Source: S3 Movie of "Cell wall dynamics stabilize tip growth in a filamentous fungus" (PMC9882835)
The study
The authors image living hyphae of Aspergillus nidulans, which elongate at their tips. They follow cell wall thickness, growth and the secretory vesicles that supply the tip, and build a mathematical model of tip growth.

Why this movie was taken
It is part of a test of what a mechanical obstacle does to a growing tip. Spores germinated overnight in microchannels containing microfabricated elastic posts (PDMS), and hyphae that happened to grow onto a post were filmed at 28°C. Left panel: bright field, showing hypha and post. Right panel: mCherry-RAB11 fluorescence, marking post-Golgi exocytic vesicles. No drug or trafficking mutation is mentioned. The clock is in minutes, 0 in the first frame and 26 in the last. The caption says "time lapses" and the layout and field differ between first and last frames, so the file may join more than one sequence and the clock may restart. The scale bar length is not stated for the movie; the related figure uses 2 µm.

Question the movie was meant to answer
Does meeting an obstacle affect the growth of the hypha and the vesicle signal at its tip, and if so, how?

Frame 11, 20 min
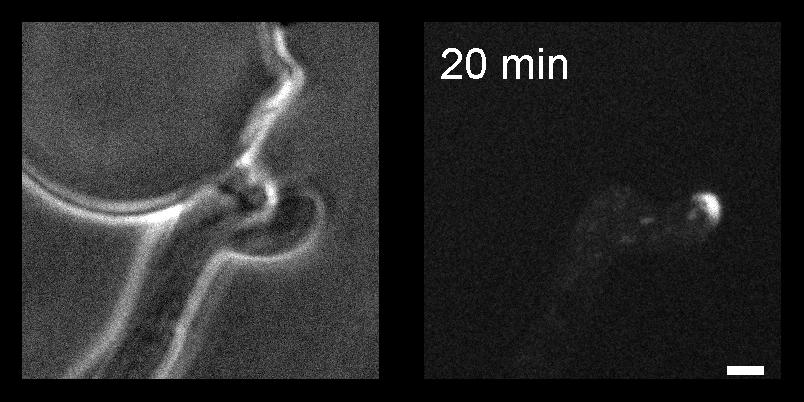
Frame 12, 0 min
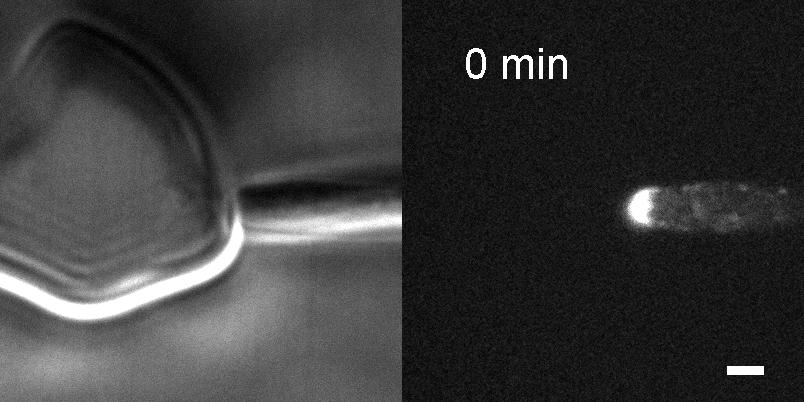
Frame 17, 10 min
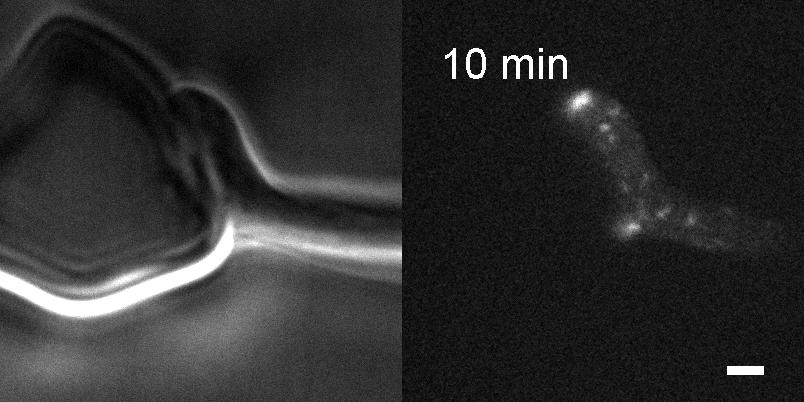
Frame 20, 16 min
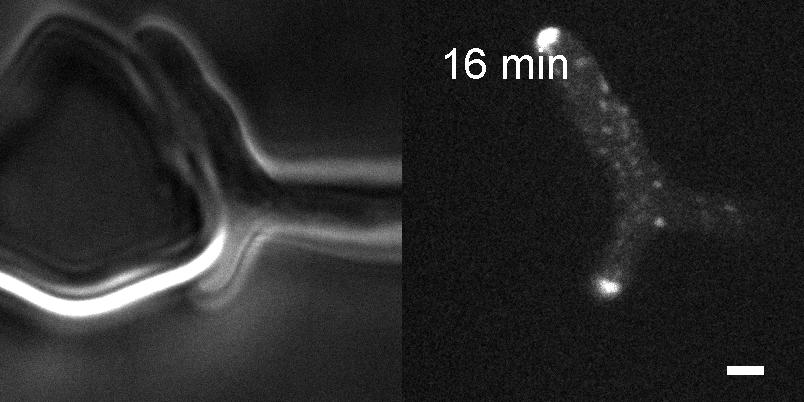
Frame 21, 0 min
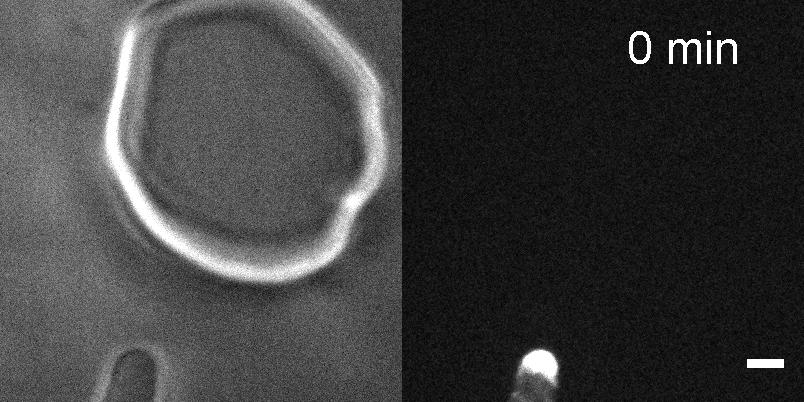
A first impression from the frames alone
One collision produces two tips in sequence: the first escapes, then a second RAB11 site forms near the abandoned apex. Frames show the cap spread at 2 min and refocused on one flank by 4 min. Signal at the outer side of the bend is faint at 8 min, clear at 10 min and growing out by 12-16 min. The notes cite Neurospora, where near-perpendicular hits dissolve the cluster and two tips form along the wall; here the second site lags by about 6 min, after the first tip is already established. Inference: the old apex may keep a latent polarity mark that recovers, or bending and post contact may stretch the convex wall and create a new site there. An ordinary lateral branch that coincided with contact is not excluded.

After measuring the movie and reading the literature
A blocked fungal tip splits in two steps
After hitting a post corner, one filmed fungal hypha out of three grew away on one side and then, 4-8 minutes later, made a second tip on the opposite flank of its old, abandoned tip.

What could not be tested comes first: this is one two-tip event, in one of three collisions, filmed every 2 min with a vesicle marker only. The cause of the second tip is untested, and S5 Fig, which shows this experiment, was not among the supplied files.

What is seen is clear. A hypha of Aspergillus nidulans runs head-on into the corner of an elastic post. Its vesicle cap dims and spreads, tip speed falls to about 0.26 µm/min, and by 4 min the cap has refocused on the upper flank and escapes along one face at 0.6-0.8 µm/min. At 10 min a second cluster appears on the lower flank and grows along the other face at 0.5-0.6 µm/min; bright field shows the bulge from 12 min. The lag is 4-8 min. The faint signal reported at 8 min is no brighter than ordinary moving spots. The second site lies 1.3-1.6 µm from the old cap centroid, at the edge of the old dome, with the first tip 7.1 µm away.

The likeliest reading is an asymmetric collision split: one flank of the blocked dome wins and the other follows. The first cap dims 39% as the second appears, more than any single fall in the other two hyphae, but this hypha changes by 36% at other times, so a shared vesicle supply is only suggested. A stored mark is not supported: a similar trace is present at the old dome of hypha 3, which made no second tip. Stretch of the convex wall cannot be separated from the old dome; the other two hyphae turned without a second cluster. A chance lateral branch fits poorly with position, direction and fast outgrowth, though no free branching rate could be measured.

The paper already reports that 21% of contacts give two domains and opposite branches, citing this movie. The text read gives no order or delay; S5A may show it. The nearest independent result, Neurospora 'hit and split', forms two daughter clusters at about 2 min from paired bulges, and cites a 7 s gap in spontaneous apical branching. What is left as new is a minutes-long delay in a single event: a modest variation on a known response. Many collisions filmed faster, in depth and with active Cdc42, would show whether it is usual.

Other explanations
1) Latent polarity mark at the old apex (about 10%). For: site 1.3-1.6 µm from the old cap centroid; percentile 93-99 from 4 to 8 min. Against: it is at the cap edge, not the apex; hypha 3, which made no second tip, reaches equally high percentiles at its old dome (94.6 at 16 min, 100 at 20 min), so such a trace does not predict a new tip; no landmark is imaged.

2) New site from bending or stretch of the convex wall (about 13%). For: the site is on the outer side of the bend. Against: the turn arose by new tip growth; 2 of 2 other hyphae turned sharply with no outer-wall cluster. Convex wall and old dome coincide here, so the two are inseparable.

3) Ordinary lateral branch coinciding with contact (about 7%). Against: position on the old dome, growth along the other face, outgrowth within one 2 min frame; the free branch in S4 has a weak patch for many minutes before a slow bulge, and EV and growth rise over 10-20 min. No free-hypha branching rate at this distance from the tip could be measured.

4) Second site present earlier but out of the confocal plane (about 8%). For: spinning-disk imaging; the cap at 2 min is less sharp (normalised gradient 0.088 against 0.109-0.121 in adjacent frames). Against: no lower bulge in bright field before 12 min. The fall of the first cap at 10 min is not clearly a focus loss (0.105 against 0.112 at 8 min).

5) Splice, drift or display artefact (under 1%): continuous sequence, smooth registration, bright field and fluorescence agree.

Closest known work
PMC9882835 (opened): same movie; two domains and opposite branches reported; no order or lag in the text read.

PMC6613077 (opened), nearest independent result: Neurospora 'hit and split', n = 37. Same: cluster lost on near-orthogonal contact, two daughters along the wall in opposite directions. Differs: dissolution at 70 s and two daughter Spitzenkörper at about 2 min from paired bulges; here one tip is established 4-8 min before the other. It also cites spontaneous apical branching in which the second Spitzenkörper follows the first by about 7 s, and reports a later daughter at a lateral opening while the parent keeps its Spitzenkörper.

PMC12109565 (passages): species differ between apical splitting and collision-induced branching behind the tip (23.5 µm mean in Neurospora); no Aspergillus in what was read.

PMC4371639 (passages): Candida tips oscillate and turn, no tip splitting.

PMC8092280 (passages): A. nidulans passes narrow channels undisturbed; Neurospora makes several tips on exit.

Left as new: only the minutes-long lag and the position on the losing flank, in one event.

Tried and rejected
Splice, drift, background, saturation: sequence continuous; the 0 min cap clips, so its fall to 2 min is a lower bound.

Persistent signal at the site, 4-8 min: 93-99th percentile of shaft puncta, not accepted, because the same kind of test on hypha 3 (no second tip) also reaches 94.6 and 100. In hypha 1 the old dome falls from 100 at 12 min and 93.5 at 14 min to 41, 1 and 31, so signal on a losing flank can simply vanish. Control areas in these hyphae are small, so percentiles are rough.

Shared vesicle pool: the 39% fall exceeds every single-step fall in 23 steps of the other hyphae (maximum 23%), but steps of similar size occur in this hypha at contact (-36%) and 4-6 min (+36%); kept as suggestive.

Defocus as the cause of that fall: sharpness barely changes (0.112 to 0.105).

S2 (5 frames viewed), S4 and S5 give no collision test; in S5 a cap lost to a turgor drop reforms as one cap.

